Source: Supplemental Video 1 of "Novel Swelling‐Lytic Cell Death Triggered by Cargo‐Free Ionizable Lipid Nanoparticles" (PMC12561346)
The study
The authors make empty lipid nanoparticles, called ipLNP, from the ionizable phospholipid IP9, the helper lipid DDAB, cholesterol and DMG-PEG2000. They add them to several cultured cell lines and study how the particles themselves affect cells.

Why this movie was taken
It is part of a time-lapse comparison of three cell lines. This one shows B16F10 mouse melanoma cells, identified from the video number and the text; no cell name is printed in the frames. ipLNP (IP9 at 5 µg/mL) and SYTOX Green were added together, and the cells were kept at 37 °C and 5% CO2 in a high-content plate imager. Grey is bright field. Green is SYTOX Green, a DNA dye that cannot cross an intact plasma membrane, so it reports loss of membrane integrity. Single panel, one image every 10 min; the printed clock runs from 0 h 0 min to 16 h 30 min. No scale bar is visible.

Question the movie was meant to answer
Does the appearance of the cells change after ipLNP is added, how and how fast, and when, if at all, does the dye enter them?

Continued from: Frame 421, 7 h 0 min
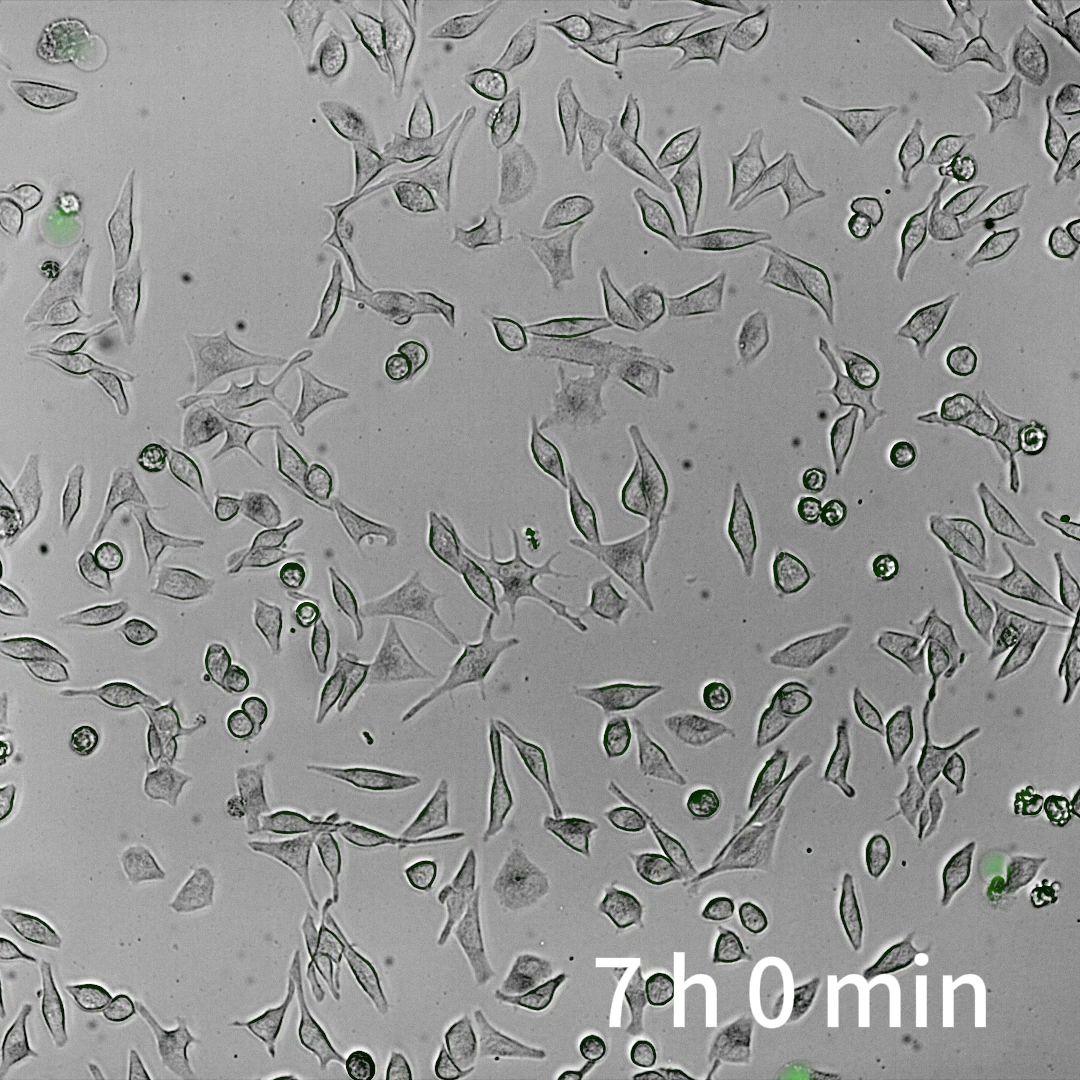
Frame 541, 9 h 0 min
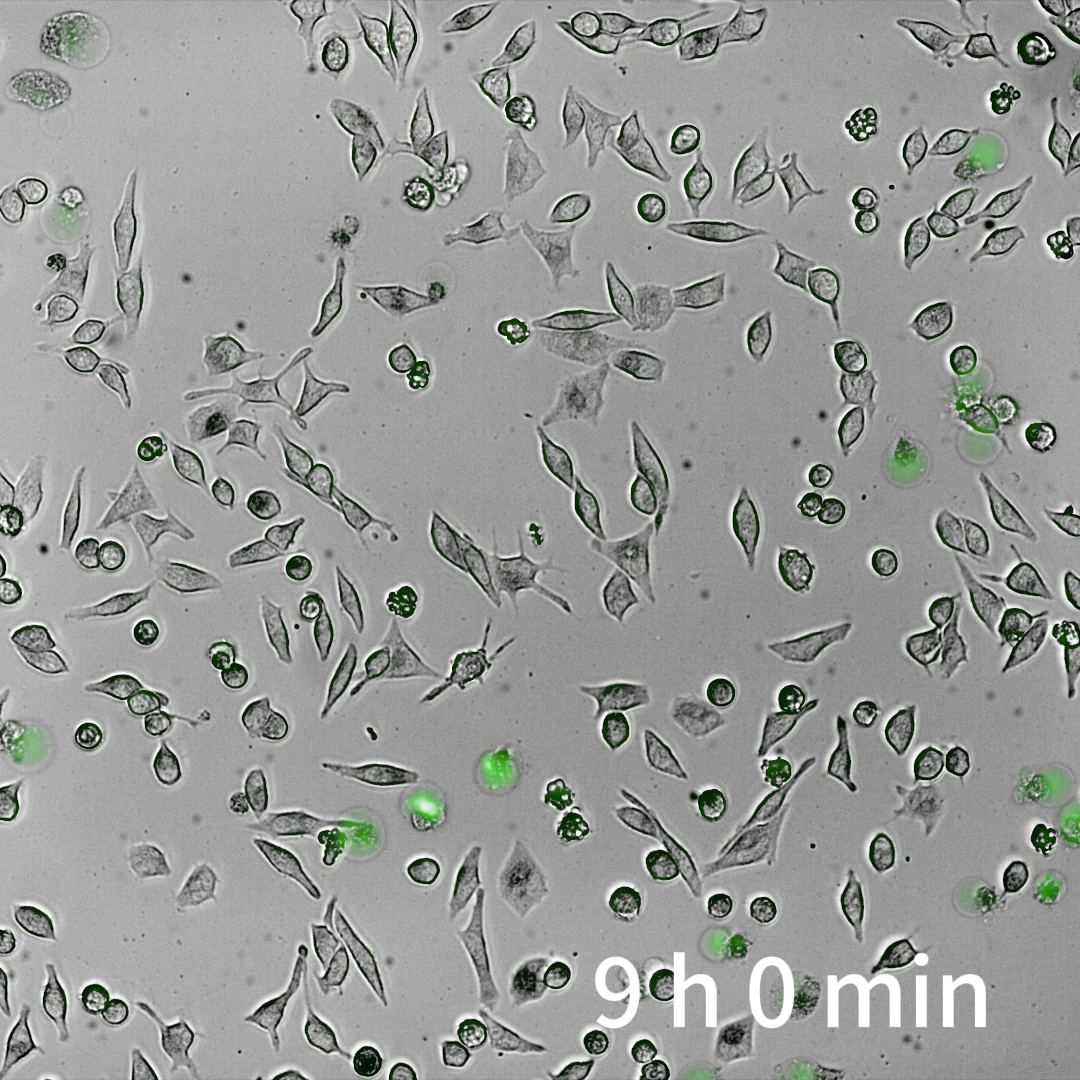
Membrane failure now spreads through the population: clearly SYTOX-positive bodies rise from about four to roughly seventeen. Several cells show the same order of events. A spindle cell at lower right becomes a blistered cluster within ten minutes, before 9 h. Below it, an angular cell is already blistered at 8 h, pushes out a clear bubble at 8 h 40 min, and fills with dye by 8 h 50 min. The dye-free right-edge cluster likewise turned dye-positive by 8 h. Near the lower left centre, three neighbours fail one after another, two of them within 10 to 20 min of first appearing blistered.

An upper-left cell takes a shorter route: between 8 h 10 min and 8 h 20 min it goes from a smooth spindle to a granular oval with no blisters, then gains faint dye and a small pale bubble by 8 h 40 min. Here leakage may come before, or without, strong cortical contraction.

Blebbing followed by osmotic swelling and rupture fits apoptosis ending in secondary lysis. Large membrane bubbles are also known from caspase-3-cleaved gasdermin E in other tumour cells (PMC6389936), and explosive swelling from MLKL-driven necroptosis (PMC5752838); no marker here decides. Most cells remain dye-negative, though more are rounded; the asynchrony suggests each cell crosses an internal threshold.

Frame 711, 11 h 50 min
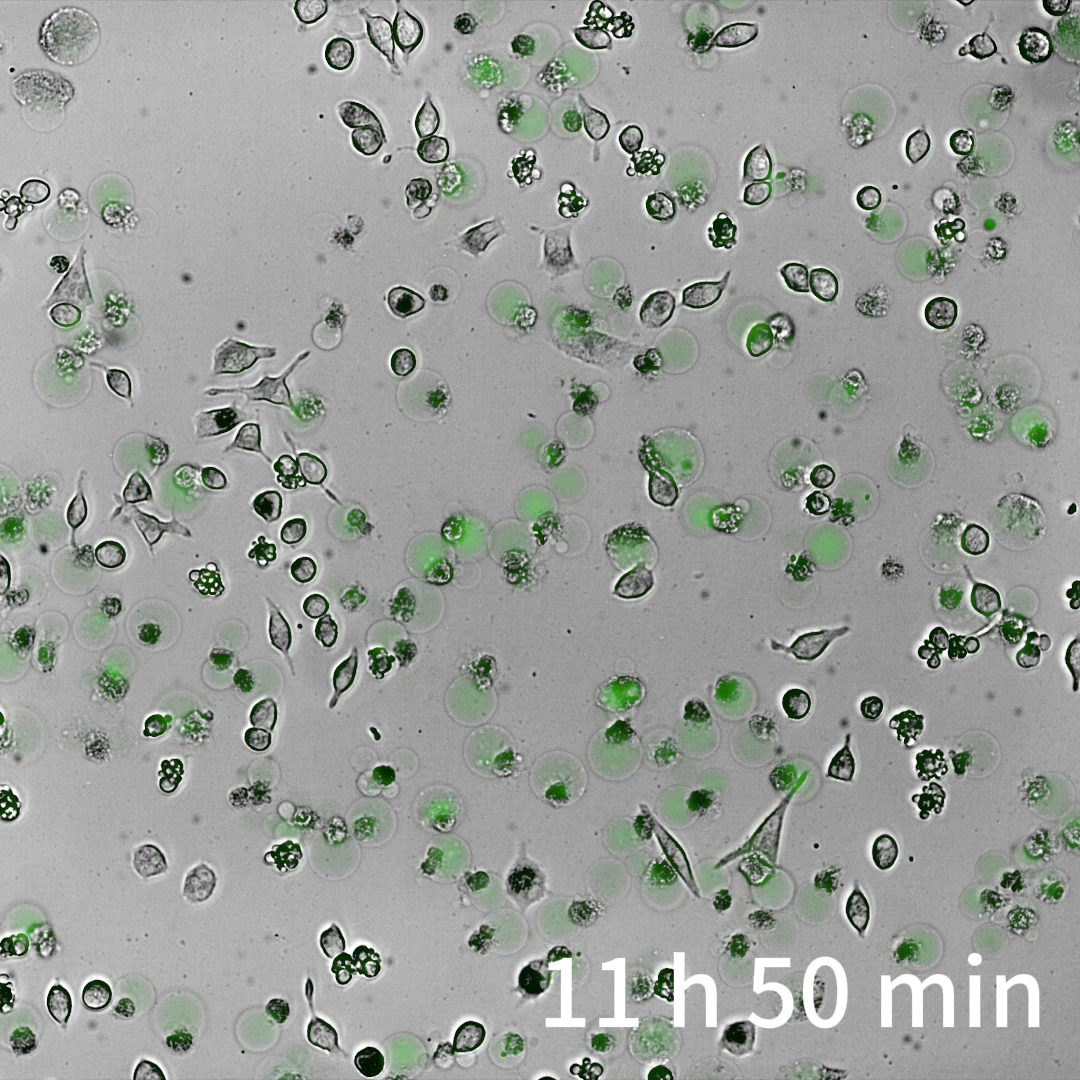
Lytic death accelerates: within under three hours, dye-positive bodies rise from roughly seventeen to about half the population, and few cells stay broadly spread. The typical remnant is a condensed, dye-rich body attached to a thin-walled balloon. Diffuse SYTOX Green inside many balloons suggests that nucleic acid leaks into them while their membranes still hold it, although the dye has entered.

The final steps are fast but vary between cells. At lower right, a star-shaped cell retracts from 11 h 10 min, then it and two neighbours become blistered clusters within the same ten minutes, before 11 h 50 min. Nearby, a smooth oval cell swells and bubbles by 11 h 40 min and fills with dye by 11 h 50 min; any blistering was too brief to record. Simultaneous failure could reflect a shared signal or chance.

The upper-left dead body has lost its dye, probably as nucleic acid escapes or degrades, so the signal undercounts deaths. Many retracted spindles and ovals, some 80 by eye, still exclude dye, even beside ruptured neighbours, and about twenty more are blistered but not yet leaky. Death is therefore still strongly unsynchronised.

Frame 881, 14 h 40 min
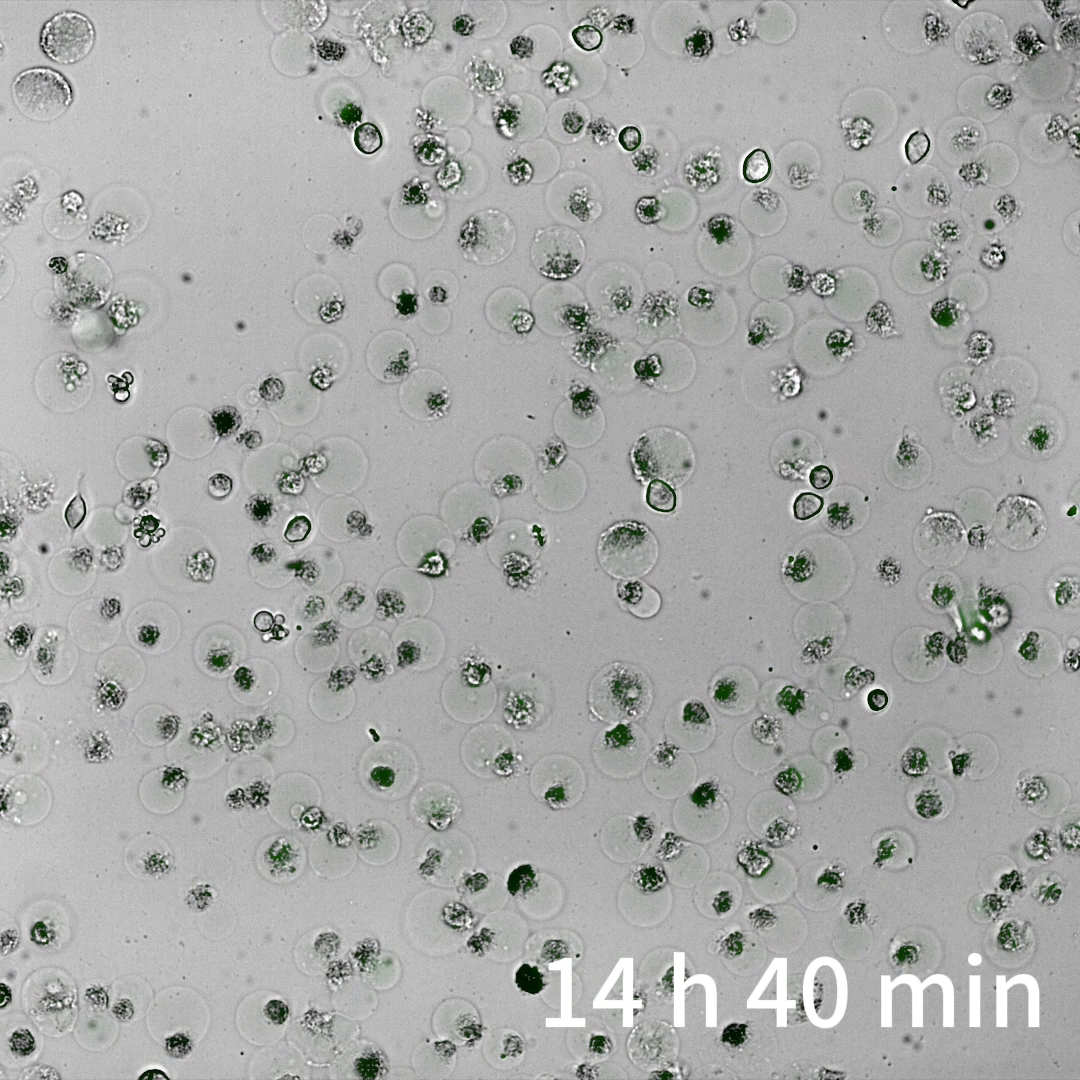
Lytic death is now almost complete: only about a dozen compact, smooth melanoma cells still exclude SYTOX Green in their interiors, and a few others are blistered. Even the long spindles that persisted at 11 h 50 min are gone.

Late deaths clarify the last step. At lower right, an oval cell becomes irregular at 13 h 50 min, has one large bubble by 14 h 10 min, and ruptures by 14 h 30 min. Another cell, lobed at 13 h 40 min, regains a smooth outline by 14 h 30 min, then balloons within ten minutes. Its smoothing was therefore not recovery; blebs probably merge as cortical contraction weakens and the cell swells. A very dark cell, perhaps rich in melanin, keeps its dark material in the body while its balloon stays clear.

Most balloons persist but have lost their diffuse dye, so they held nucleic acid only temporarily, probably because it escaped or degraded. Late-rupturing cells also stain weakly, so dye depletion or bleaching may contribute.

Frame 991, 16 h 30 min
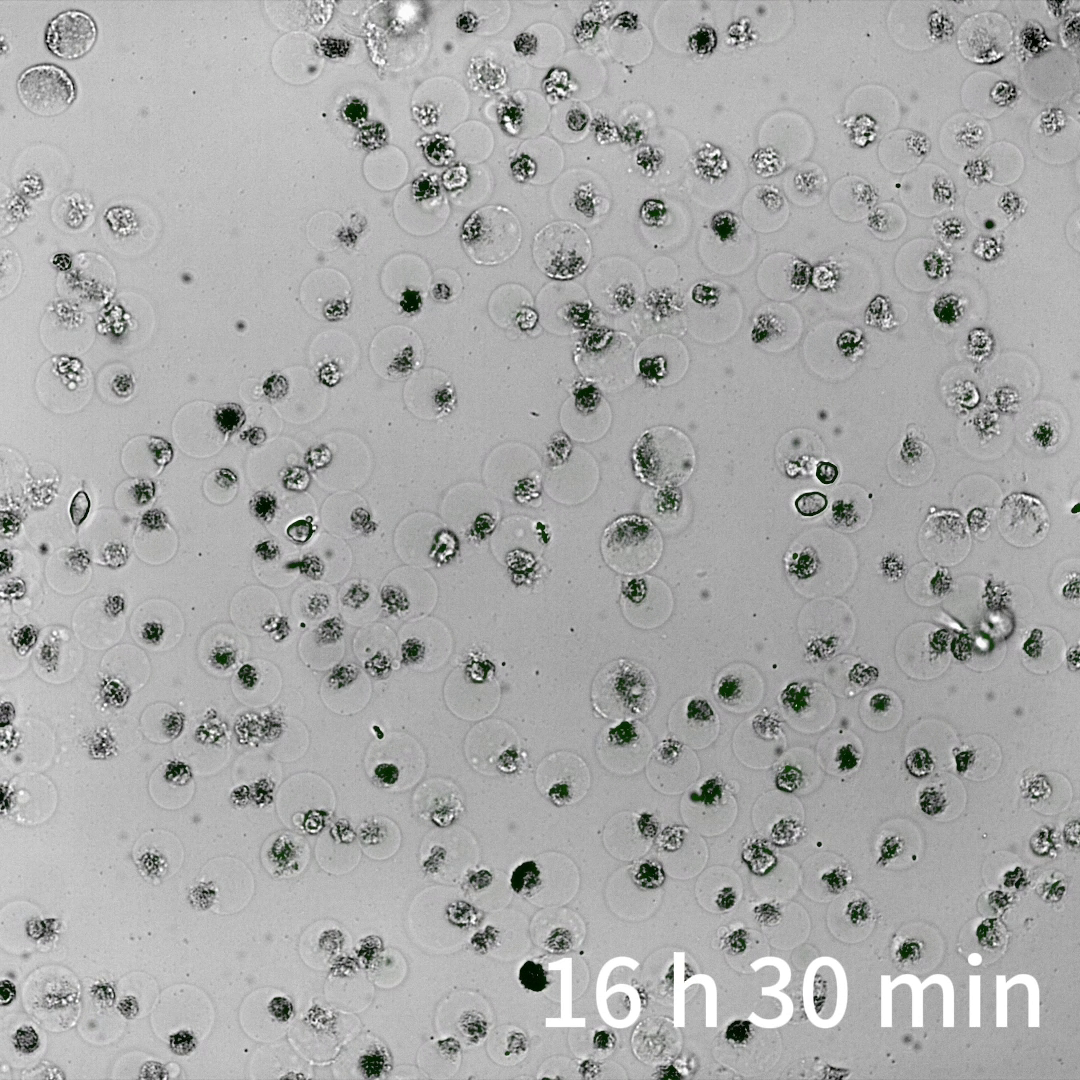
Lytic death is nearly complete: only about four compact melanoma cells still exclude SYTOX Green from their interiors, and only two of them look smooth. These are a small spindle on the left and an oval right of centre; the oval's round neighbour is shrunken and mottled, and an angular cell left of centre has carried small blebs since at least 15 h 50 min. The blistered cells seen at 14 h 40 min have all become granular remnants, so none recovered.

The last deaths repeat the earlier order. A smooth oval cell at upper right becomes notched from 15 h 10 min, swells to a smooth ball by 15 h 50 min, and is a granular remnant beside a pale balloon by 16 h. A central one is lobed from 15 h and balloons between 15 h 30 min and 15 h 40 min. Smoothing before rupture again marks swelling, not recovery. The few holdouts may have taken up fewer particles or tolerate the stress better.

Balloons still hold their round outlines for hours after rupture, almost all without diffuse dye. Their membranes are probably leaky but not shattered, and without phagocytes the remnants are not cleared. Dye entry therefore followed collective retraction by hours, though no untreated control appears here.

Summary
These melanoma cells begin as a spread, proliferating, adherent layer whose plasma membranes exclude SYTOX Green. Some margins draw in within 10 min, but for the first hour rounded cells still cleave and daughters respread, so the spindle, contractile ring and adhesions work. After about 1 h 10 min no clear division is seen up to 3 h 50 min; instead some cells round or blister and flatten again, and a few stay round. By about 3 h to 3 h 50 min retraction is collective: most cells are spindles or ovals, probably because adhesions release and cortical tension pulls the bodies in.

Membrane failure comes later. A few cells take up dye between 6 h 20 min and 7 h, roughly seventeen are positive by 9 h, and about half by 11 h 50 min. Many cells blister, balloon and rupture, often within 10 to 60 min. Only about four cells still exclude the dye at 16 h 30 min, two of them already shrunken or blebbed, and earlier remnants have mostly lost their diffuse dye. Slow, unsynchronised progress to a fast end suggests that hidden stress accumulates until each cell crosses a threshold. Apoptosis with secondary lysis, gasdermin-driven lysis and necroptosis all remain possible.

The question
The movie answers timing and appearance clearly, but cause and mechanism only partly. Cells retract before their membranes fail: compare 0 h 0 min with 3 h 50 min, when shape has changed across the population without clear new nuclear dye. Convincing entry starts at 6 h 20 to 6 h 40 min, spreads by 9 h, and accompanies widespread ballooning at 11 h 50 min. Dye alone would underestimate death at 16 h 30 min, because many remnants stain weakly. The two companion movies also end in widespread dye entry, much of it by 3 h 50 min in one and by 6 h 30 min in the other on their printed clocks, so they are not controls. Without an untreated or vehicle control, the movie cannot assign the change to ipLNP, and it shows neither uptake nor a death-pathway marker. It therefore does not tell us whether injury starts at the surface or in endosomes.

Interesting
1. Some cells that stay broad end differently. Two at the upper left, flat at 3 h 50 min, and others still spread at 9 h or 11 h 50 min, become large balloons with granules scattered inside, whereas most remnants are a condensed body beside a clear balloon. Cell spreading or cortical contractility may set the form of death. Moderately sure of the difference, unsure why; test with blebbistatin, and caspase and gasdermin-cleavage assays.

2. Diffuse SYTOX Green fills many balloons at 11 h 50 min but is almost gone by 16 h 30 min while their outlines persist. Leaky membranes may briefly hold nucleic acid. Remnants in one companion movie keep most of their dye brightness for many hours with images every 10 min, which makes bleaching alone less likely if exposure and display were matched; dye depletion could still contribute. Sure of the loss, unsure of the cause. Test with DNase or RNase, labelled histone and less illumination.

3. A few cells turn very dark. In the kymograph one darkens progressively from about 8 h, and in the frames it is still attached at 11 h 50 min. Melanin may be made or concentrated as the cell shrinks, though thickness could mimic this. Low confidence; test with tyrosinase inhibition and melanin assays.

